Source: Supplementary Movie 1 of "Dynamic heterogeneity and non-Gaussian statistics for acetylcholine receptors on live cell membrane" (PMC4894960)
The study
The authors culture muscle cells dissected from Xenopus embryos, label individual acetylcholine receptors (AChRs, transmembrane neurotransmitter receptors about 7 nm across) with fluorescent quantum dots, and use single-particle tracking to study how they move laterally in the membrane.

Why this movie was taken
It is an example of the raw tracking data. It shows one labelled AChR on a live muscle cell two days after dissection; no drug treatment is mentioned. The receptor is tagged with biotinylated α-bungarotoxin and a streptavidin-conjugated quantum dot (Qdot 655). The grey-white pixelated spot is the quantum dot; the cyan line is the path tracked so far. The cell itself is not visible. Single panel, inverted microscope with EMCCD camera, digitally magnified about 3 times. Played in real time; the cyan clock gives seconds, from 3.40 s to 187.80 s in the first and last usable frames. Scale bar (white, top right) 2 µm. The sampling interval and whether this is the upper or lower membrane are not stated for this movie.

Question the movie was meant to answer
How does a single AChR move in the membrane of a live muscle cell over about three minutes?

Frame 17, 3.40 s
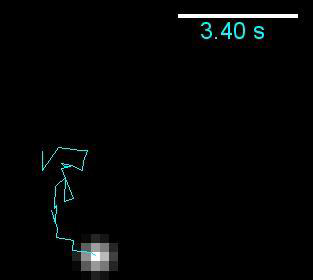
The acetylcholine receptor is a five-subunit cation channel spanning the muscle membrane; at the neuromuscular synapse it opens when acetylcholine binds and depolarises the fibre. In embryonic muscle, earlier work shows that some receptors are held in dense clusters by the scaffold protein rapsyn and its cytoskeletal links, while others drift through the lipid bilayer and can be captured as a synapse forms. Lateral mobility therefore helps determine where receptors accumulate. Here α-bungarotoxin, which binds the α-subunits almost irreversibly, carries the quantum dot, so the movie reports movement rather than channel activity. The spot's blurred width reflects optics and pixel size, not the 7 nm receptor. The experiment asks whether one receptor wanders freely, stays confined, becomes trapped or switches between these behaviours.

At 3.40 s this receptor is clearly mobile: its path already ends about 2 µm from where it began, with individual steps of up to roughly 0.5 µm, so it is not firmly anchored in a cluster. It turns back on itself and makes a small knot of short steps before moving on. That knot could be a brief encounter with an obstacle or binding partner, but chance alone can produce it, and a track this short cannot separate simple diffusion from directed drift.

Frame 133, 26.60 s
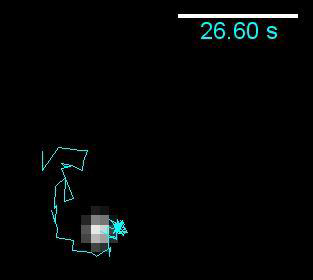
The receptor has switched from wandering to being held almost still. After 3.40 s it moves on about another 0.6 µm, reaches a small patch by about 5 s and stays there until about 25 s, its steps piling into a dense knot roughly 0.3 µm across. A receptor that had covered about 1.6 µm between 0.20 and 3.40 s would be very unlikely to stay there by chance for 20 s, so this is much stronger evidence of trapping than the earlier small knot. Its displacement inside the knot does not grow with time, so most of the jitter is probably localisation error, and its diffusion falls below the 0.001 µm²/s used to call receptors immobile in Xenopus muscle (PMC2714859). The signal is dark in moments from 13.80 to 15.40 s and at 25.00 s, probably quantum dot blinking, since it returns at the same place.

By 26.60 s the receptor lies about 0.3 µm outside the knot's centre, so the hold seems reversible rather than permanent. So complete a stop fits binding to rapsyn-linked scaffold or capture in a membrane pit better than roaming in a wide corral, although an actin fence little wider than 0.1 µm, or the multivalent dot catching on something, could look the same.

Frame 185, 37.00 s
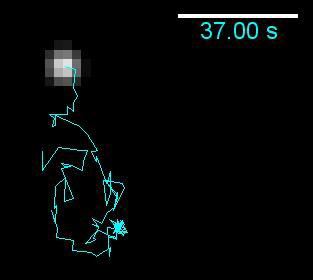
The receptor has escaped the trap and is diffusing widely again, which strengthens the case that the hold was reversible. It lingers within about 0.3 µm of its 26.60 s position until 28.20 s, then wanders off and ends at 37.00 s about 2.8 µm from the trap. Renewed travel argues against permanent anchoring to scaffold, and makes internalisation at the trap less likely.

Its progress is uneven: it doubles back repeatedly between 29.80 and 31.80 s, covers about 1 µm by 33.80 s, then reverses briefly before moving on. Such reversals suit thermal wandering better than steady motor transport. Its short steps give a diffusion coefficient of about 0.05 µm²/s. Quantum-dot tracking in Xenopus muscle found most receptors near 0.01 µm²/s and a minority above 0.1, commonest in young cultures (PMC2714859), so this one is fairly fast but not exceptional. At that rate it would typically move about 1.5 µm after release; going 2.8 µm is unusual but possible by chance, and slow drift of the membrane cannot be excluded. Release was probably the breaking of a weak bond or a gap in a barrier, but the track cannot distinguish these.

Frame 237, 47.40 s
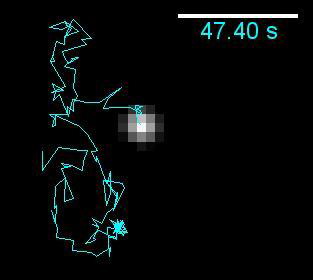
The receptor is still diffusing, and its reversal makes one-way transport even less likely. It carries on away from the trap for about 0.8 µm, turns back at around 40 s, and retraces beside its outward path until it crosses it. It then moves sideways, covering about 1 µm between 44.20 and 45.80 s. The narrow out-and-back strip might suggest a cytoskeletal corridor, but the sideways exit shows no lasting barrier there, and a random walk can make such a shape. The outward run as a whole, about 3.7 µm in 12 s, is longer than a walk with these step sizes usually covers, so brief drift along the way remains possible.

It lingers twice, near 44.20 s and just before 47.40 s, each time within about 0.2 µm and for under 2 s. These stops are far briefer than the 20 s hold and need no binding. Displacements over 1.6–2 s intervals give roughly 0.06 µm²/s, close to the value from its shorter steps before 37.00 s, so neither the membrane nor the receptor need have changed.

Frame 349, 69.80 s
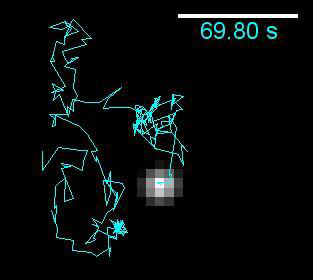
The receptor spends about 20 s loosely confined and then leaves, so it can be kept in one area without being held at one point. From about 46 to 65.80 s it criss-crosses a patch roughly 0.9 µm across, about three times wider than the knot of the first trap. It is about 0.5 µm from its 47.40 s position at 51.40 s, back by 54.60 s, and out to the far side and back again by 62.60 s. From about 55.4 to 59.4 s it stops almost completely, within roughly 0.1 µm, and then resumes. At its earlier rate, free diffusion would typically carry it about 2 µm in 20 s, so chance alone is unlikely; the pause just before 47.40 s now looks like the start of this confinement.

Outside that stop, its short steps are nearly as large as during free diffusion while its range stops growing. That pattern suits a leaky actin corral with an occasional weak binding site inside it better than a firm anchor or uniform slowing. After an outward loop and a return, it leaves and by 69.80 s lies about 1.2 µm from its 65.80 s position. Membrane folds seen in projection could also compress the path, and the track cannot separate these.

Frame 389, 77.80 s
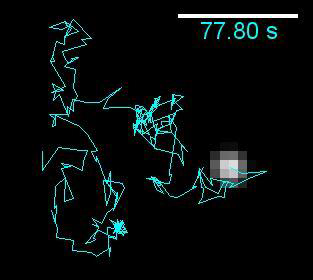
The receptor is diffusing freely again outside the patch that slowed it, which supports reading that confinement as local and leaky rather than as a lasting change in the receptor. It first lingers within about 0.3 µm until 71.40 s, then moves roughly 0.7 µm by 72.20 s. Over the next few seconds it doubles back repeatedly, returning at 75.40 s close to a point it had already visited, before reaching about 1.8 µm from its 69.80 s position and turning back. Its net displacement is about 1.2 µm in 8 s, close to the 1.4 µm expected from the earlier 0.06 µm²/s.

The quick run fits the same random walk, since an occasional large displacement is expected by chance, and the reversals argue against sustained motor-driven transport. The pause and the back-and-forth are too brief to imply binding. The receptor probably found a gap in a barrier or lost weak contacts in the patch, but its path cannot show which.

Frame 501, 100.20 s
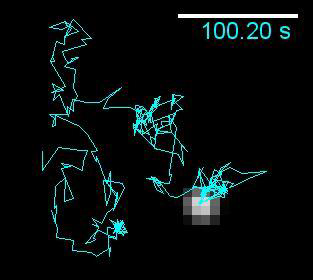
The receptor has slowed sharply and become confined again, its third such episode, now in a patch about 0.6 µm across. It falls back from its outward loop by 78.20 s but keeps taking steps of typically 0.35 µm in 0.4 s until about 81 s. Its steps then shrink several-fold, and it stays in the patch until about 100 s, where free diffusion at its earlier rate would typically carry it about 2 µm. The quantum dot goes dark several times, first at 85.00 s, probably blinking, since it reappears in the same patch.

The slowing is uneven. The receptor is almost still from about 84 to 88.6 s, building a dense knot at the far end, then crosses the patch by 93.00 s and is almost still again, about 0.35 µm away, from about 95 to 99.8 s; at 100.20 s it lies some 0.2 µm further on. A barrier around a patch this wide would limit its range without shrinking its short steps so much, so weak binding sites or crowding probably contribute. A membrane fold seen in projection is possible; one firm tether is not a good fit.

It had doubled back freely over the same ground before 77.80 s, so this feature does not hold it on every visit, or something about the receptor changed.

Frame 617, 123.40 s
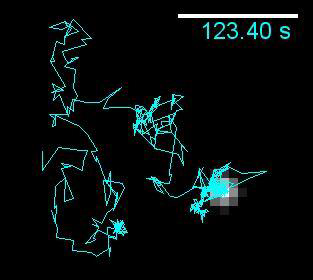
The receptor is still confined. It has stayed near the same patch for about 42 s, the longest hold so far, where free diffusion at its earlier rate would typically carry it about 3 µm. Until at least 108.20 s it lingers at the end where it sat at 100.20 s, building a knot about 0.3 µm across that extends beyond the earlier patch. By 111.80 s it has moved about 0.5 µm back, and from then to 123.40 s its steps mostly fill in the ground it had already covered.

My 0.6 µm patch was therefore too small: the region is now about 1 µm long, with at least two places where the receptor slows. Its return strengthens the case for a persistent local feature, probably linked compartments or weak binding sites, over one fixed, short tether. A membrane fold or sticking by the multivalent dot remains possible. The first two holds lasted about 20 s each and this one has passed 40 s, but three episodes cannot establish progressive immobilisation.

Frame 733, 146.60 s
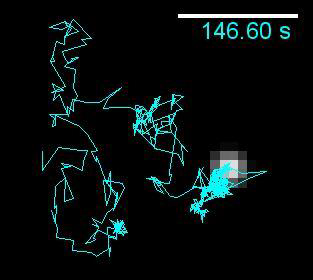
The receptor is still confined, now for about 65 s, where free diffusion at its earlier rate would typically carry it nearly 4 µm. It is not fixed: it moves about 0.4 µm to one end of the patch by 127.40 s, falls back by 131.40 s, lingers near the middle until about 140 s, and then shuttles to and from that same end, reaching it at about 141 s and again at 146.60 s. The dot is dark at 142.60 s and again near 144 s, probably blinking, since it reappears within the patch.

New steps fill a zone only about 0.6 µm long and add little or nothing to the knot at the opposite end, where it sat from 100 to 108 s. This is consistent with linked compartments, with the receptor kept in one for a while by an actin barrier that opens rarely, or with weak binding sites. Repeated back-and-forth fits neither a single rigid anchor nor steady transport. Internalisation into a vesicle cannot be excluded, but internalised quantum-dot-labelled receptors in Xenopus muscle were brighter, steadier and moved almost linearly, whereas single surface ones blinked and wandered (PMC3934987), and this one still does the latter.

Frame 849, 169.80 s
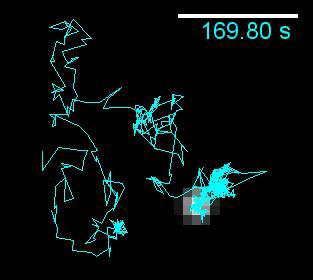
The receptor has crossed back to the other end of its confinement zone and slowed there again, which supports more than one holding place within the region. The crossing is not direct: it shifts about 0.5 µm by 150.60 s, swings some 0.4 µm back to the region's outer edge from 151.4 to 152.2 s, adding a small spur of new ground, and only then reaches the far end by about 155 s. The dot blinks repeatedly on the way, including at 158.20 s. From about 155 to 169.80 s it stays within roughly 0.2 µm of the knot it had left by 111.80 s, where free diffusion at its earlier rate would typically carry it nearly 2 µm.

The whole confinement has now lasted about 88 s with little new ground covered. Return to one end is expected within so small a region; the renewed slowing there is the stronger clue, and suggests a persistent feature such as weak scaffold binding or a smaller actin corral. The doubling back on the way suits thermal wandering rather than transport between the two ends. It argues against a single short tether, but a membrane fold remains possible, and a vesicle in the cortex less likely.

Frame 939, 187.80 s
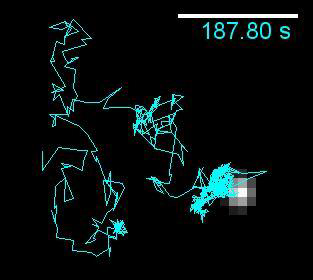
The receptor is still confined as the movie closes, after about 106 s in which free diffusion at its earlier rate would typically carry it about 5 µm. It leaves the end where it had slowed, moves about 0.3 µm by 173.00 s and as far again by 175.80 s, and from about 178 to 187 s lies almost still, within roughly 0.1 µm, at the opposite end. The quantum dot is dark at 185.00 s, probably blinking. In the last half second it shifts about 0.25 µm and at 187.80 s lies just outside its earlier outward loop. It had passed within about 0.13 µm of this point near 152 s, so one step cannot show whether an escape has begun.

The crossing takes several seconds and the receptor has stopped at several points along the region, so two holding places may be too tidy: many weak contacts or a crowded domain could slow it throughout. A membrane fold remains possible; a cortical vesicle is less likely while the dot blinks and wanders like a single surface receptor.

Over three minutes, this single receptor alternates between diffusion and confinement of about 20, 20 and at least 106 s, with no sustained directed transport. One track cannot show whether this is typical or identify the cause.

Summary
Acetylcholine receptors are ion channels that must gather where nerve meets muscle. Earlier work shows rapsyn-linked scaffolds hold some in clusters, while others diffuse and can be captured. Here one bungarotoxin-tagged receptor alternates between wandering and local confinement. It travels about 1.6 µm between 0.20 and 3.40 s, is held almost still from about 5 to 25 s, then escapes and wanders back and forth until about 46 s. It roams a looser 0.9 µm patch until 65.80 s, stopping there once for about 4 s, then diffuses outward again. At about 81 s its steps shrink several-fold, and it stays in a region about 1 µm long until the end, at least 106 s, moving between spots where it pauses.

At 187.80 s it has just shifted to the region's edge, close to ground it had touched before, so an escape cannot be claimed. Reversals suit thermal motion in an uneven membrane. Corrals, weak binding or membrane folds could cause the holds; a vesicle in the cortex is less likely, since the dot keeps blinking and wandering as single surface receptors do (PMC3934987).

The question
The receptor moves intermittently, with stretches of roughly random diffusion, at about 0.05–0.06 µm²/s, interrupted by reversible confinement, and no sustained directed transport. One outward run, about 3.7 µm in 12 s, is longer than its step sizes would usually give, but it reverses. It spends about three quarters of the movie confined, yet its path spans nearly 4 µm. The 3.40 and 47.40 s frames show the wandering and the first dense knot; 77.80 s shows the second patch left behind; 146.60 and 187.80 s show the last patch filling in with little new ground gained.

The movie answers clearly for this receptor, but only partly for receptors in general. My diffusion rates are rough, localisation error inflates the knots, and one track reveals neither typical behaviour nor mechanism.

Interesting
1. The three holds differ in kind. In the first the receptor is immobile within measurement error for about 20 s; in the second it takes nearly normal steps within 0.9 µm for 20 s; in the third its steps are small for over 106 s. Binding, a corral and crowding could each dominate in turn. I am confident they differ, but unsure why. Acetylcholine receptors in CHO cells also alternate free walks with confinement, but there the stops last milliseconds (PMC6086833). Many tracks, with rapsyn and actin imaged alongside and actin disrupted, would test this.

2. The last region is elongated, and the receptor pauses at both ends and at points between. This could mean linked compartments, scattered binding sites or a membrane fold; my confidence is low. Three-dimensional tracking with a membrane dye, and tracking a lipid probe in the same patch, would separate geometry from receptor binding.

3. The receptor crosses the last patch with large steps from about 72 s, leaves once at 77.4 s, and slows there only at about 81 s. Capture may be probabilistic, or the receptor's own state may have changed; both are speculative. A membrane-impermeant quencher would test internalisation, and a monovalent, smaller label would test sticking by the dot.

